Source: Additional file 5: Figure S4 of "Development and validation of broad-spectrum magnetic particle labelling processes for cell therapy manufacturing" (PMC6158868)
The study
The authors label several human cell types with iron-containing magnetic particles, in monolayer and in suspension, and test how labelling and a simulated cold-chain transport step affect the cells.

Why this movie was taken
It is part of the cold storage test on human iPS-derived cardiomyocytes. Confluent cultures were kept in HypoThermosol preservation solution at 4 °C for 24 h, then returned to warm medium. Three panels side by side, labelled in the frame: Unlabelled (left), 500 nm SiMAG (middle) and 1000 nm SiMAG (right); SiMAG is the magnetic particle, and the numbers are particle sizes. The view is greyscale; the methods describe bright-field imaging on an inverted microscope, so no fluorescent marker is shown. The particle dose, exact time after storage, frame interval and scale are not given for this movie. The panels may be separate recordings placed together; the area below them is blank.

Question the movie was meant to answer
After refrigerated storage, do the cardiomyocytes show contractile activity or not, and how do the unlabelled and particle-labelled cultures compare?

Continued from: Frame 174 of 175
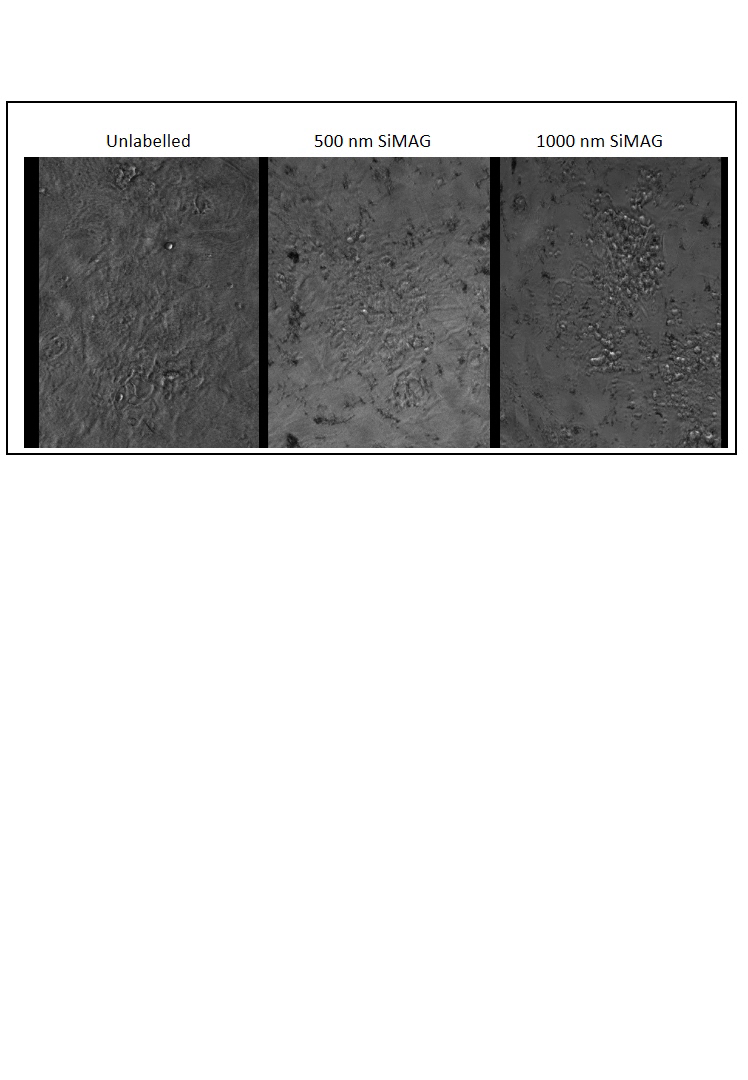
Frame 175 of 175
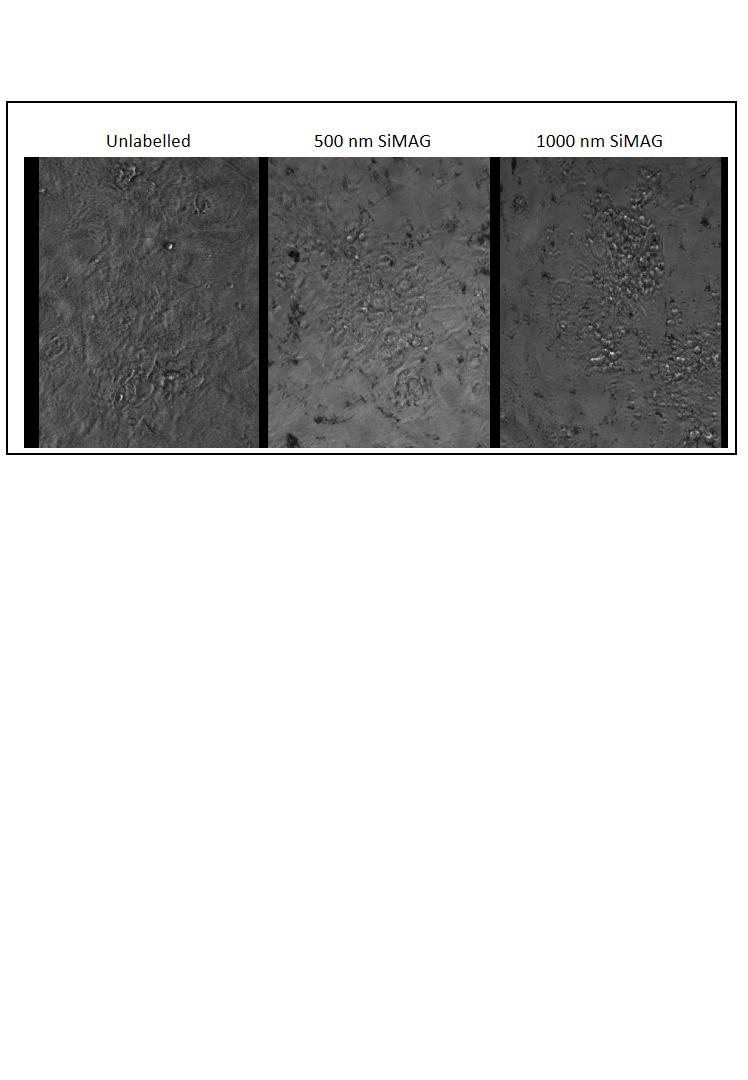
The 500 nm mass appears contracted in the last frame only because its recording starts again: the image matches the movie's opening, in which the mass was already shortened. This is not a new beat, and it gives no short interval. The mass has beaten at about 42, 41 and 40 frames, and two frames after reaching rest it would not be due again. It therefore leaves the reading of the soft state as relaxation intact.

The unlabelled sheet is at rest and the 1000 nm clumps do not change between frames 174 and 175.

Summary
Human iPS-derived cardiomyocytes beat through their own pacemaking: an action potential admits calcium, the sarcoplasmic reticulum releases more, sarcomeres shorten, and SERCA and Na⁺/Ca²⁺ exchange then clear the calcium. Beating after cold storage requires this chain to recover on rewarming.

All three cultures beat. The unlabelled sheet contracted three times, starting near frames 18, 58 and 107, and relaxed by about frames 30, 70 and 121; the contraction at frame 146 is its first beat replayed. The 500 nm mass was relaxing from a contraction when the movie began, then contracted near frames 38, 80, 121 and 161, relaxing within about 12 frames each time; its contracted image at frame 175 is a restart. The 1000 nm clumps contracted near frames 18, 62, 105 and 151, and the first three beats relaxed fully; the fourth was cut off at frame 157 when that recording restarted.

In each beat the cells were drawn inward and returned to the same resting places. The largest movements were about 2% of the field's width in the unlabelled and 500 nm fields and about 1% at 1000 nm. SiMAG patches in contracting tissue moved with it. Time is known only in frames, so no beat rate can be given.

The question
The movie answers the first part: yes, the cardiomyocytes show contractile activity after refrigerated storage, unlabelled and with either particle. Compare frames 15 and 23 for the unlabelled sheet, 70 and 84 for the 500 nm mass, and 90 and 110 for the 1000 nm clumps. Displacement is inward, reverses, and repeats with nearly the same pattern, so focus shift, drift or a video artefact does not explain it. This agrees with other work, in which engineered iPS-cardiomyocyte tissue kept for three days at 4 °C in HypoThermosol beat synchronously after rewarming (PMC11265564).

The comparison is only partly answered. Beats began about 40-49 frames apart in the unlabelled sheet, 40-42 at 500 nm and 43-46 at 1000 nm, which gives no sign that particles stop or strongly slow beating, provided that the three recordings play at the same speed. Less of the 1000 nm field moves, and by smaller amounts, but its cells lie in clumps. With one field per condition, separate looped recordings and no pre-storage view of these cultures, the movie cannot rank them or attribute a difference to particle size.

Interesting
The 500 nm mass keeps the steadiest interval (about 42, 41 and 40 frames), while the unlabelled sheet has only two intervals, about 40 and 49. Particle loading therefore shows no visible disturbance of rhythm. Confidence is moderate for the pattern and low for any meaning, since so few beats are recorded. Longer timed calcium imaging or electrode-array recordings, with unchilled controls, would test it.

Separate clumps in the 1000 nm field, and distant parts of the unlabelled sheet, move within the same image update. This suggests that gap-junction coupling survives storage, even where rounded clumps are divided by flat cells. Confidence is moderate, since mechanical pulling could look similar at this frame rate. Fast optical mapping of voltage, with and without a gap-junction blocker, would separate these explanations.

SiMAG patches within and beside the contracting 500 nm mass move inward with the cells and back again, as do patches within the 1000 nm clumps, while patches in the quiet edges of the 1000 nm field stay still. The particles are therefore probably attached to or inside the tissue rather than lying loose on the dish, so the movie does test contraction of particle-bearing tissue. Confidence is high for the movement and low for whether particles are inside cardiomyocytes. Iron staining combined with cardiac troponin, plus confocal or electron microscopy, would locate them.

